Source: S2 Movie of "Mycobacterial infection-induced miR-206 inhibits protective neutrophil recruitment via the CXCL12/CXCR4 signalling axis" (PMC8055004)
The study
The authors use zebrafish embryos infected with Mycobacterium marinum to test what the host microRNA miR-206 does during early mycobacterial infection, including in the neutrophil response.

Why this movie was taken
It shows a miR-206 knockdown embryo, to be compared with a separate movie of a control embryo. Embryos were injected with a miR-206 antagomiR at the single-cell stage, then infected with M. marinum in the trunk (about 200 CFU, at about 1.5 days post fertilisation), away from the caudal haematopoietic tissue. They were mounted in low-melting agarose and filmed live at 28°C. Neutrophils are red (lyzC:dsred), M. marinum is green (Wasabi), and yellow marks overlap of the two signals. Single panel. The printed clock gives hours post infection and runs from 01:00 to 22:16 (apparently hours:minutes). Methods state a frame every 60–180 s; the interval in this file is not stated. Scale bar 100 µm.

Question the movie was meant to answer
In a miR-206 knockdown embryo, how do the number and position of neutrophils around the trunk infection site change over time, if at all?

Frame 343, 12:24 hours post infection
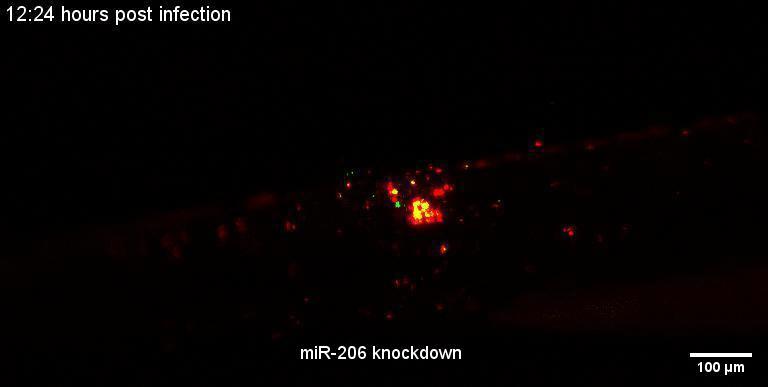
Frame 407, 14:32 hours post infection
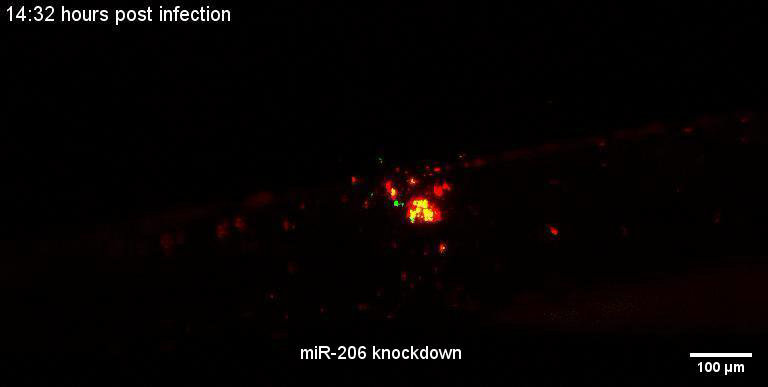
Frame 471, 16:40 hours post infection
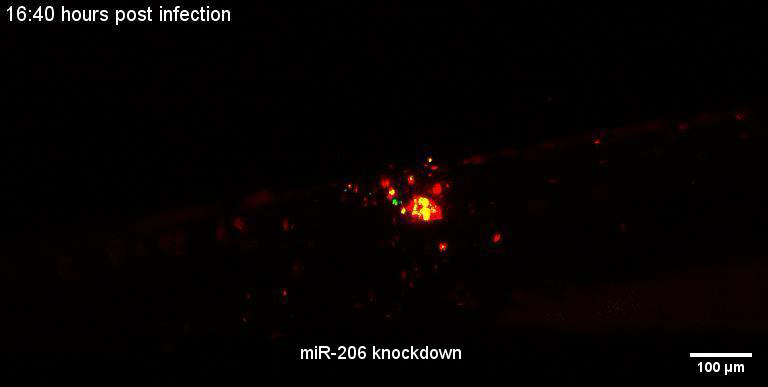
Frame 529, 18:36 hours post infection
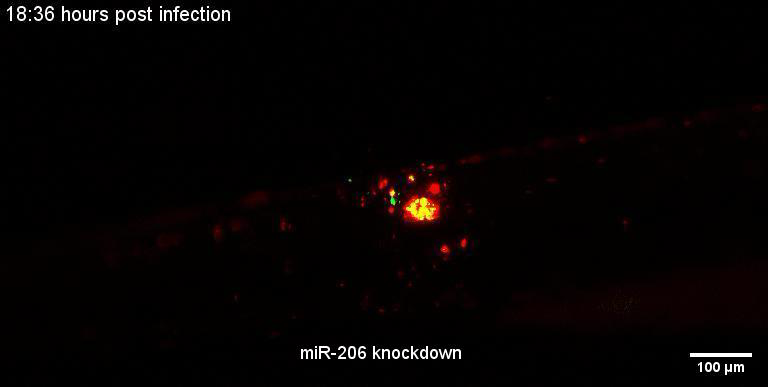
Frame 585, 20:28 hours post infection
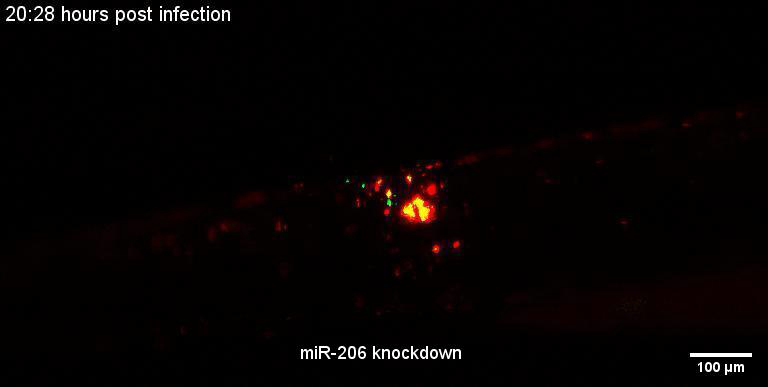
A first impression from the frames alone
Neighbouring neutrophils become one large, round, bacteria-free lyzC:dsred body that stays for hours. Not described in the notes. At about 11:16 this position holds elongated, irregular neutrophil signal. By about 13:44 to 15:00 it becomes one bright, increasingly round body roughly 15 to 20 µm wide, with little Wasabi, and it keeps its place beside the core to the end. It looks larger than the single neutrophils nearby, although glow could enlarge it. Inference: it could be a tight neutrophil cluster, a swollen dying neutrophil, or a macrophage filled with engulfed neutrophils, since dsRed is stable. Each would mean that lasting lyzC:dsred does not equal live neutrophils.

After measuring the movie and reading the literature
Two neutrophil signals merge and stay put
In one miR-206 knockdown fish, one neutrophil-sized red spot moved into one larger parked red spot beside the infection, and the resulting round body, with almost no bacterial signal, stayed there for the last 7.5 hours filmed; whether it is a cell cluster, a dying cell, an engulfing cell or overlap in depth was not tested.

What cannot be tested comes first: the movie has no nuclear, membrane, macrophage or death marker and no depth, so what the body is made of stays open. Everything below rests on one body and one joining event in one embryo.

The body is there. It can be followed from the last frame back to about 10:00. Its aspect ratio falls from about 2 to about 1.1-1.2, it has little Wasabi, and it is 15-19 um across where red spots are typically about 10 um. From about 15:20 it holds its offset from the bacterial core.

The pixels add an event the reader did not isolate. A second, neutrophil-sized spot, tracked from 07:04, approaches and parks beside the body by about 10:00. At 14:36-14:52 it moves in, leaving a weak remnant; two inner peaks persist for about an hour, then one is seen. Across all images, light at the second position falls from 8,035 to 2,583 while the body rises from 22,288 to 29,191. The fall is unmatched among 85 control splits. The rise is the largest but only barely, body light drifts by similar amounts at other times, and fixed boxes balance poorly. The light balance therefore supports joining without proving it; the frame-by-frame movement is the stronger evidence.

A small arrested neutrophil cluster is the plainest reading. Zebrafish neutrophils are known to stop, round up and be joined by others, although published wound swarms averaged about two hours. Engulfment of the parked neutrophil, or overlap in depth, would look much the same here. One swollen dying cell fits less well because two objects become one and the body was already broad.

It did not repeat: 0 of 3 other movies. The control infection movie has no lasting red-only body by a measure that detects this one, and the wound movies show crowds or small spots. One embryo per condition gives no basis for a knockdown effect.

The paper's time-lapse figures plot fluorescent area and dwell time, not cell fate, and the passages read do not mention it. Its dwell-time plot tops out near 2.5 h; this composite stays at least 12 h. That is a modest caution that some sustained signal may be parked material. The reader's further inference, that lasting red is no longer live neutrophil, is untested. Confocal imaging with a macrophage reporter and nuclear label would decide.

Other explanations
(a) Efferocytosis or cell-in-cell by a macrophage or another neutrophil (about 20%). For: stationary partner, quick inward move, inner peaks becoming one, remnant left, red kept. Against: no macrophage or death marker; neutrophil apoptosis is infrequent in zebrafish wounds. Untested.
(b) Overlap in depth without contact (about 15%). For: no z information. Against: the pair then keeps one position for 7.5 h.
(c) One swollen or dying neutrophil (about 10%). For: round and immobile; the body's light gain is near its normal drift. Against: two objects become one, and the body's light is about 2-3 times most compact references even before the join, on a display scale that is not calibrated.
(d) Display or focus artefact for the rounding (about 5%). Blur measure falls from 0.285 to 0.247, but a neighbouring structure near (390,190) stays elongated, 2-2.9, up to f521. Compression blocks are about one cell wide, so exact roundness is unreliable. Peaks are not clipped.
(e) Unrelated cells replacing one another: disfavoured from f271 on by continuous tracking; not excluded before.

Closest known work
NEAREST: PMC8298094 (opened by passages): zebrafish pioneer neutrophils stop, round up and become swarm centres; S. aureus clusters also shown; persistent swarms last 2.17 h on average. Same: arrest, rounding, later joining. Left as new: one small, nearly bacteria-free example beside a M. marinum lesion lasting at least 7.5 h after the join; mechanism unknown.
PMC6124908 (opened): macrophages and neutrophil removal at zebrafish wounds; neutrophil apoptosis infrequent.
PMC5105078 (opened): apoptotic zebrafish neutrophils smaller and rounder; this body is larger.
PMC1716176 (opened): neutrophils phagocytosing apoptotic neutrophils in mouse lung; resembles rival (a).
PMC7289964 (opened): review of zebrafish phagocytes and removal of apoptotic neutrophils.
PMC5529371 (search abstract only): neutrophil response to M. marinum.

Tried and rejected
Swelling as the main event: the body is already wide before the join. Exact light conservation: my first version rested on selected frames; the all-frame test shows larger scatter, so it is now supportive only. Clipping and repeated frames: none. Focus loss: small. First back-track of the second spot jumped onto the body and was repeated with the body excluded. One reference fit locked onto the body (f411) and was ignored. Shape self-correlation rose only from 0.83-0.84 to 0.87-0.90, not proof of arrest.

